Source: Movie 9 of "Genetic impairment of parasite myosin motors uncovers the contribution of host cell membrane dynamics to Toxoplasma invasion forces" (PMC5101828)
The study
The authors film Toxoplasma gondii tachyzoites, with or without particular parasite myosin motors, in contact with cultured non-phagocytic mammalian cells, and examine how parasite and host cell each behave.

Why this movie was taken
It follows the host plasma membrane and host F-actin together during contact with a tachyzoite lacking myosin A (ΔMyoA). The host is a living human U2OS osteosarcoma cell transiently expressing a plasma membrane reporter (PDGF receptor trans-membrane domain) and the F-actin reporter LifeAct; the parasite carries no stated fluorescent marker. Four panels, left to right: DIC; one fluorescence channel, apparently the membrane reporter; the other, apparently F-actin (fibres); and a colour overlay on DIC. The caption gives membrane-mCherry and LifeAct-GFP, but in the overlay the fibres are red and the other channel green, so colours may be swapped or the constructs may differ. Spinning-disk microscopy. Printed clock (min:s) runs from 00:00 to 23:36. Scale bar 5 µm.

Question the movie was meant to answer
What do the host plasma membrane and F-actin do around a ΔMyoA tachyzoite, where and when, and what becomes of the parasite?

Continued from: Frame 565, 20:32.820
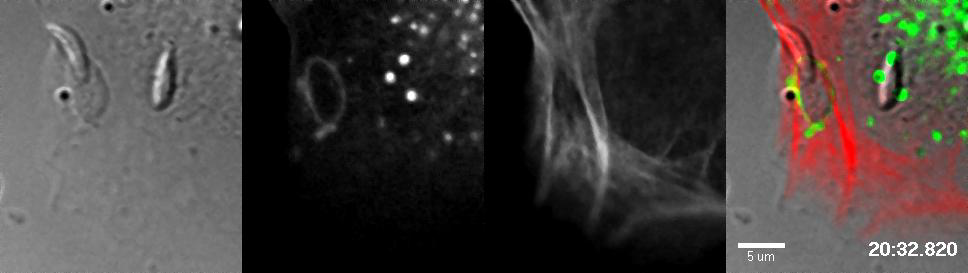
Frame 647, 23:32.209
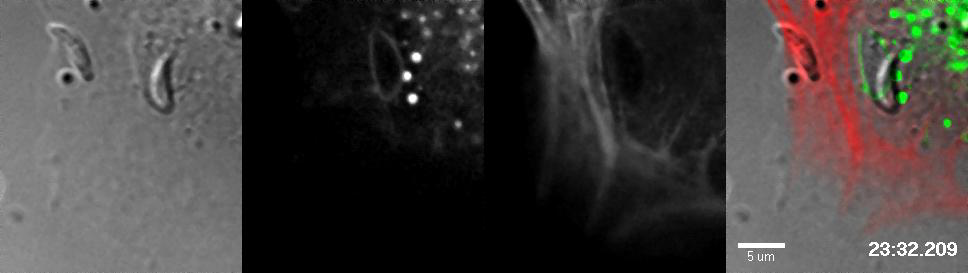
The host abruptly relocates the vacuole-like compartment inward. It first creeps about 1.4 µm farther toward the marginal neighbour, its leading-end bar stretching out by 21:34, then speeds up, moving almost 1 µm in the next 9 s. Between 21:43 and 21:52 it jumps more than 4 µm across the inner stress fibre into the thicker cell interior; at 21:47 its outline is smeared in mid-move. It then creeps only another 1.5–2 µm. The first part of the jump runs at 0.7 µm/s or more, over fifty times the earlier drift.

The stress fibres and neighbour barely move, so this isn't whole-cell drift. A matching oval void opens in the host F-actin, and a nearby vesicle shifts aside, both supporting a genuinely intracellular vacuole. The membrane patch at the entry end stays behind near the margin, suggesting that the vacuole has parted from its entry site. The leading-end knob instead follows the vacuole and hangs from it by a short bridge until about 21:56, then dims, leaving a spot on the wall. Squeezing between the converging fibres, or release of the attachment at the entry end, may have let the vacuole spring inward; microtubule motors could also contribute.

The vacuole stays about 7 µm long without an actin coat. The interior parasite tips, pivots and ends overlapping it, drawing no cup. Host-assisted entry is now well supported, though the moment of sealing was never directly seen.

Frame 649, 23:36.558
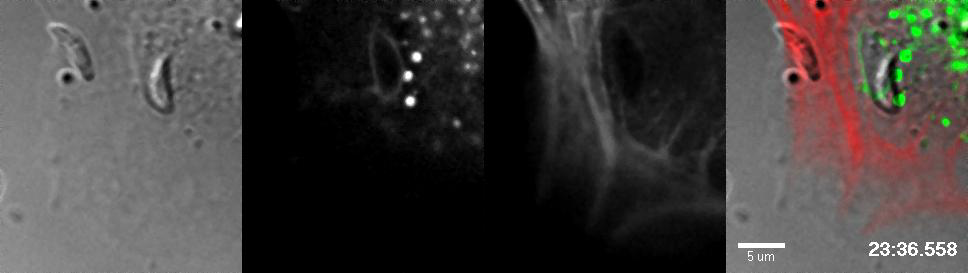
The relocated vacuole has come to rest in the host interior, and the movie ends without further rearrangement. Its membrane outline and the matching void in host F-actin keep their size and place over these 4.4 s, with no actin coat. The inward jump was therefore a brief episode, not continuing fast transport. Release from mechanical constraint fits that, although motor-driven movement that stalled or met crowded organelles could look the same.

One bright vesicle beside the vacuole shifts by about 0.4 µm, ordinary host trafficking that shows the cytoplasm is still active, and another lies against the vacuole wall. The membrane-positive spot left by the knob stays on the vacuole's outer wall, with a faint streak leading from it toward the margin, so a thin connection to membrane there cannot be excluded. The overlapping interior parasite and the marginal neighbour stay still and draw no cup. Host wrapping was thus local to one parasite, and its actin was transient.

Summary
Wild-type tachyzoites drive themselves into host cells with MyoA. This ΔMyoA parasite moved only slowly, and the host's membrane and cortical actin supplied much of the visible movement. From 00:00 to 01:22 the marginal tachyzoite crept over the thin host edge, and F-actin thinned beneath it, then partly refilled. A membrane streak near its leading end by 02:15 became a compact F-actin and membrane spot at 02:28. It grew into a cup by 03:38, then both walls swept rearward and closed behind the parasite by 06:24, while the parasite's tip was displaced backward. From about 06:45 to 09:57 the body passed through a constriction into a membrane-lined compartment. The fold lost most of its F-actin between about 07:15 and 08:12, and its membrane collapsed into a cap, which shrank to a tuft by 12:39. The probable vacuole drifted through the cortex, then jumped more than 4 µm inward between 21:43 and 21:52 and came to rest. A marginal neighbour and an interior parasite, which kept pivoting above the host, drew no cup.

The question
The movie answers this partly, and well for the sequence of events. Host membrane and F-actin rise together at the contact site (02:28–04:17), sweep over the parasite and close behind it (05:32–06:24). F-actin then disappears from around the parasite while membrane remains as the compartment wall (07:15–09:57, 16:05). The parasite ends in a probable intracellular vacuole, best supported by its relocation, the matching F-actin void and the membrane patch left behind at the entry end (21:47–23:36). Host-assisted entry is therefore well supported. Sealing was never seen, focus shifts affect several intensity changes, and no junction marker was used. One entry without a wild-type comparison cannot show that losing MyoA caused the wrapping, or whether the parasite survives.

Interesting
1. The vacuole wall keeps the membrane reporter (09:57–23:36), and in another ΔMyoA entry from this study a PDGF receptor trans-membrane reporter stays on the vacuole for over six hours. In other work, the moving junction acts as a sieve for host membrane proteins [PMC3053350]. Wrapping may weaken this sieving, extra membrane layers may carry the label in, or host vesicles may deliver it later. Retention is clear; the cause is uncertain. Test: label RON proteins at the junction and compare reporter entry with wild-type parasites.

2. The constriction shifts rearward along an almost stationary body as the front lobe grows (06:45–08:34). This resembles a capped junction, which slides rearward with host membrane when poorly anchored and can still form a working vacuole [PMC4316648]. Confidence is moderate, since squeezing by the fold could look similar. Test: image RON4 with host F-actin, and block host actin assembly separately from parasite actin.

3. F-actin thinned under the parasite to less than half the nearby level before the cup formed (01:01–01:23), then partly recovered. Secreted toxofilin, known to loosen the host cortex at the entry site [PMC4316648], or mechanical indentation could prime the cortex. Confidence is high for the thinning and low for the cause. Test: delete toxofilin in the ΔMyoA strain and image the cortex in three dimensions.

